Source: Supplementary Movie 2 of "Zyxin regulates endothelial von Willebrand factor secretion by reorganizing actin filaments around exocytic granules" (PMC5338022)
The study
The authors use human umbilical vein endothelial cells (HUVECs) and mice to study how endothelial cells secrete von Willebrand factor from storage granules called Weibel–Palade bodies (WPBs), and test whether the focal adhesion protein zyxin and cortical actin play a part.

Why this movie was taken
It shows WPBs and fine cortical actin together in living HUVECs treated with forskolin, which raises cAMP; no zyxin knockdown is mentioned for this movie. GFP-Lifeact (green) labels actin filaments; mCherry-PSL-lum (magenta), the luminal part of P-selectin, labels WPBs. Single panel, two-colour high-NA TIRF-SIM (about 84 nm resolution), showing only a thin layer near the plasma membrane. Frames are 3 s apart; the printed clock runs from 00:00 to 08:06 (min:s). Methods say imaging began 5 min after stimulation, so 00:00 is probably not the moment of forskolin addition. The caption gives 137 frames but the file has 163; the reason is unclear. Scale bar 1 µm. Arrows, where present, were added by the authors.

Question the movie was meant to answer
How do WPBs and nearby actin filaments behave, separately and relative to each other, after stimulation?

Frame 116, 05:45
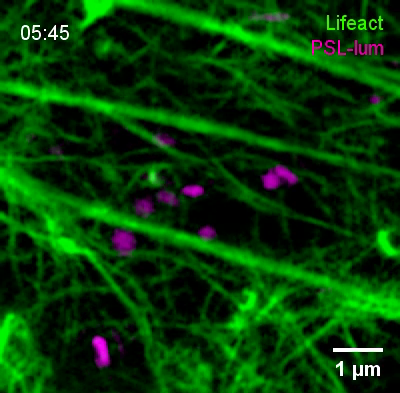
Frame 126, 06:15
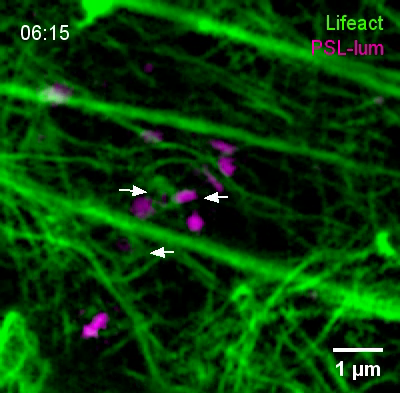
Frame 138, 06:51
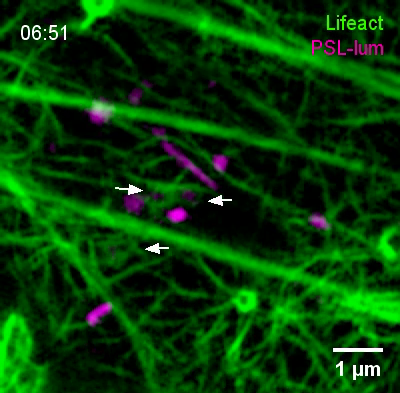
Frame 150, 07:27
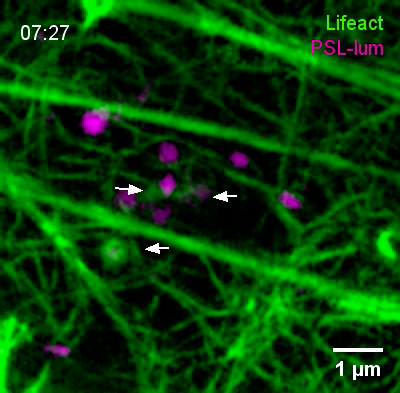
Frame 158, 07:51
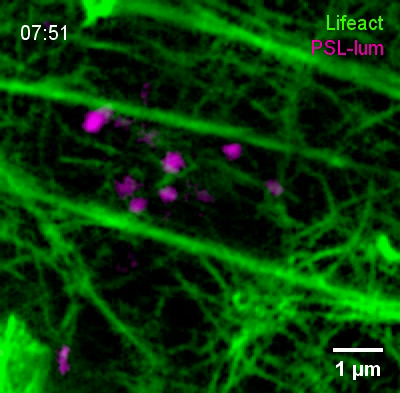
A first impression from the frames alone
Neighbouring emptied WPBs get late actin coats and scatter retained cargo almost together, in an order that does not follow when each first lost PSL-lum. Seen: the main PSL-lum losses fall near 06:06 (below the fibre), 06:06-06:12 (left central) and 06:30 (right central). Coats are clear on all three by 07:12-07:27, and residual PSL-lum spreads at about 07:12-07:15 (right central, last to lose cargo), 07:18-07:21 (left central) and 07:27-07:30 (below the fibre). Delays are therefore roughly 45, 70 and 84 s, whereas earlier sites in the same cell formed a ring within seconds of the loss. Established: actomyosin coats on fused WPBs help expel vWF, usually much sooner after PSL-lum loss. Inference: two modes may exist, immediate coating with clean emptying, and a stalled fused granule rescued later. Because release is more synchronous than fusion, coat assembly may be triggered by a shared local cue (Rho pulse, calcium or cAMP microdomain, cortical tension) and not by a clock started at fusion.

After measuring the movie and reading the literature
Delayed cargo release from three coated granules
Three storage granules dim, gain an actin shell and spill their remaining cargo within about 18 seconds of one another, but single granules elsewhere in the same paper do this after similar waits, so nothing counted here requires a signal shared between neighbours.

The test that would decide the question, delays of near against distant granules across many cells, cannot be run here. What follows rests on 3 granules in one cell, so the cause of their timing is untested.

When a Weibel-Palade body releases von Willebrand factor it rounds up, an actin shell gathers on it and cargo is squeezed out. The first reader saw three neighbouring granules apparently empty early, gain actin late and spill leftover cargo almost together, in reverse order, and proposed a shared local trigger.

The timings are real. PSL-lum falls at frames 122-125 in the lower and left granules and 130-131 in the right; signal returns at 145-146 (right), 148 (left) and 149-151 (lower). The left scatter is less secure: its cloud appears 0.3 µm to one side, beside a dim speck.

The description needs changing. All 3 sites gain actin around the dimming and again before release, and dimming is not emptying. Movie 3 shows one granule alone in its view doing the same: it dims to about a fifth or less, has an early and a late actin peak, and about 55 s later throws out a cloud with about 87% of its earlier signal. Supplementary Fig. 3 prints single granules that scatter at 60 s and at 72-81 s, Fig. 2a,b plot the sequence, and Supplementary Fig. 5 measures a granule moving off the membrane and back. Long waits need no neighbour.

A shared cue is weakly supported. The release spread (18 s) is little tighter than the dimming spread (24 s). In its favour, independent delays produce such clustering in only about 7-19% of rough draws, but the cluster was chosen after the fact. Against it, 2 of 2 close unreleased neighbours did nothing. In Movie 4 two granules about 5 µm apart release together after rounding together. In zyxin-deficient Movie 7 a granule rounds and fades with no coat or scatter in the frames sampled.

Against any simple clock, the lower granule rounded at 02:45 with an actin flash, stayed round and full about 200 s, and released about 285 s after rounding. Rounded WPBs that keep cargo and complete later are known (PMC4169479); two actin episodes on one granule may be new, but this is a single granule, it was mobile while round, and fusion was not measured.

I conclude that the sequence is the paper's own, with variable waits, and that the near-coincidence is probably chance.

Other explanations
1. Shared local trigger (Rho, calcium, cAMP, tension): about 10%. For: 3 releases in 18 s in reversed order; independent draws give that spread in about 7% (19% with long delays only) and exact reversal in about 6% (small pool that includes these events, cluster chosen after the fact). Against: 2 of 2 close unreleased neighbours did not respond; first actin responses follow each granule's own dimming. A cue acting only on already fused granules is not excluded.
2. Two modes, clean immediate against stalled and rescued: about 10%. For: 1 of 2 earlier arrowed events is clean (PSL-lum gone at 32-34, coat 34-36, 0.1-0.5 afterwards); Supp. Fig. 3b (epinephrine) also shows a quick ring and little later signal. Against: the late sites also have early actin (3 of 3); the other earlier event is confounded by a passing WPB at 66-68. A continuous range of delays fits as well.
3. Granules only left and re-entered the TIRF layer: about 5%. For: dim then bright. Against: returning signal is fragmented and spread, with coat collapse in the lower granule.
The next two concern single sites or the data and are scored separately: new granule or speck as source of the left scatter, about 25%; display, drift or splicing artefact, under 3%.

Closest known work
PMC5338022 (source, opened) is nearest: same dim, coat and scatter sequence in single granules, including waits of about 60 s (Supp. Fig. 3a). Left over: the spread of delays and their coincidence among 3 neighbours.
PMC4169479 (opened, passages): WPBs that fuse transiently collapse to swollen spheroids with cargo retained; one such rounded WPB later received a second WPB and, about 30 s after that, dispersed its content by plasma-membrane fusion. Same: rounded, cargo-holding WPB that completes later. Different: histamine or ionomycin, and no actin imaging in the passages read. Left over: two actin episodes on one granule.
PMC6166140 (opened, passages): actomyosin ring recruitment depends on secretagogue, PKC and time after stimulation and boosts VWF release. Not per-granule waits.
PMC8794916 (opened, keywords not found; abstract only): Spire1 and MyoVc in actin rings.
PMC4359923, PMC6700138 (abstracts): coats compress fused lamellar bodies; same principle, other cell.

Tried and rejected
Shared local cue: not needed, after tracing a non-releasing neighbour and a rough Monte Carlo, which alone mildly favours clustering. 'Late coats only': rejected, early actin at 3 of 3. 'Emptied' granules: rejected, signal returns. Bright WPB as source of the left cloud: not supported. Identity swap of the lower WPB: tracked 122 back to 50, one sphere of that size in view in frames 60-76, but one 24.5-px step at the rounding frame. Clean early events as contrast: 1 of 2 holds. Movies 1, 8 and 9 not opened. Compressed display intensities; a reviewer noted SIM pattern noise.

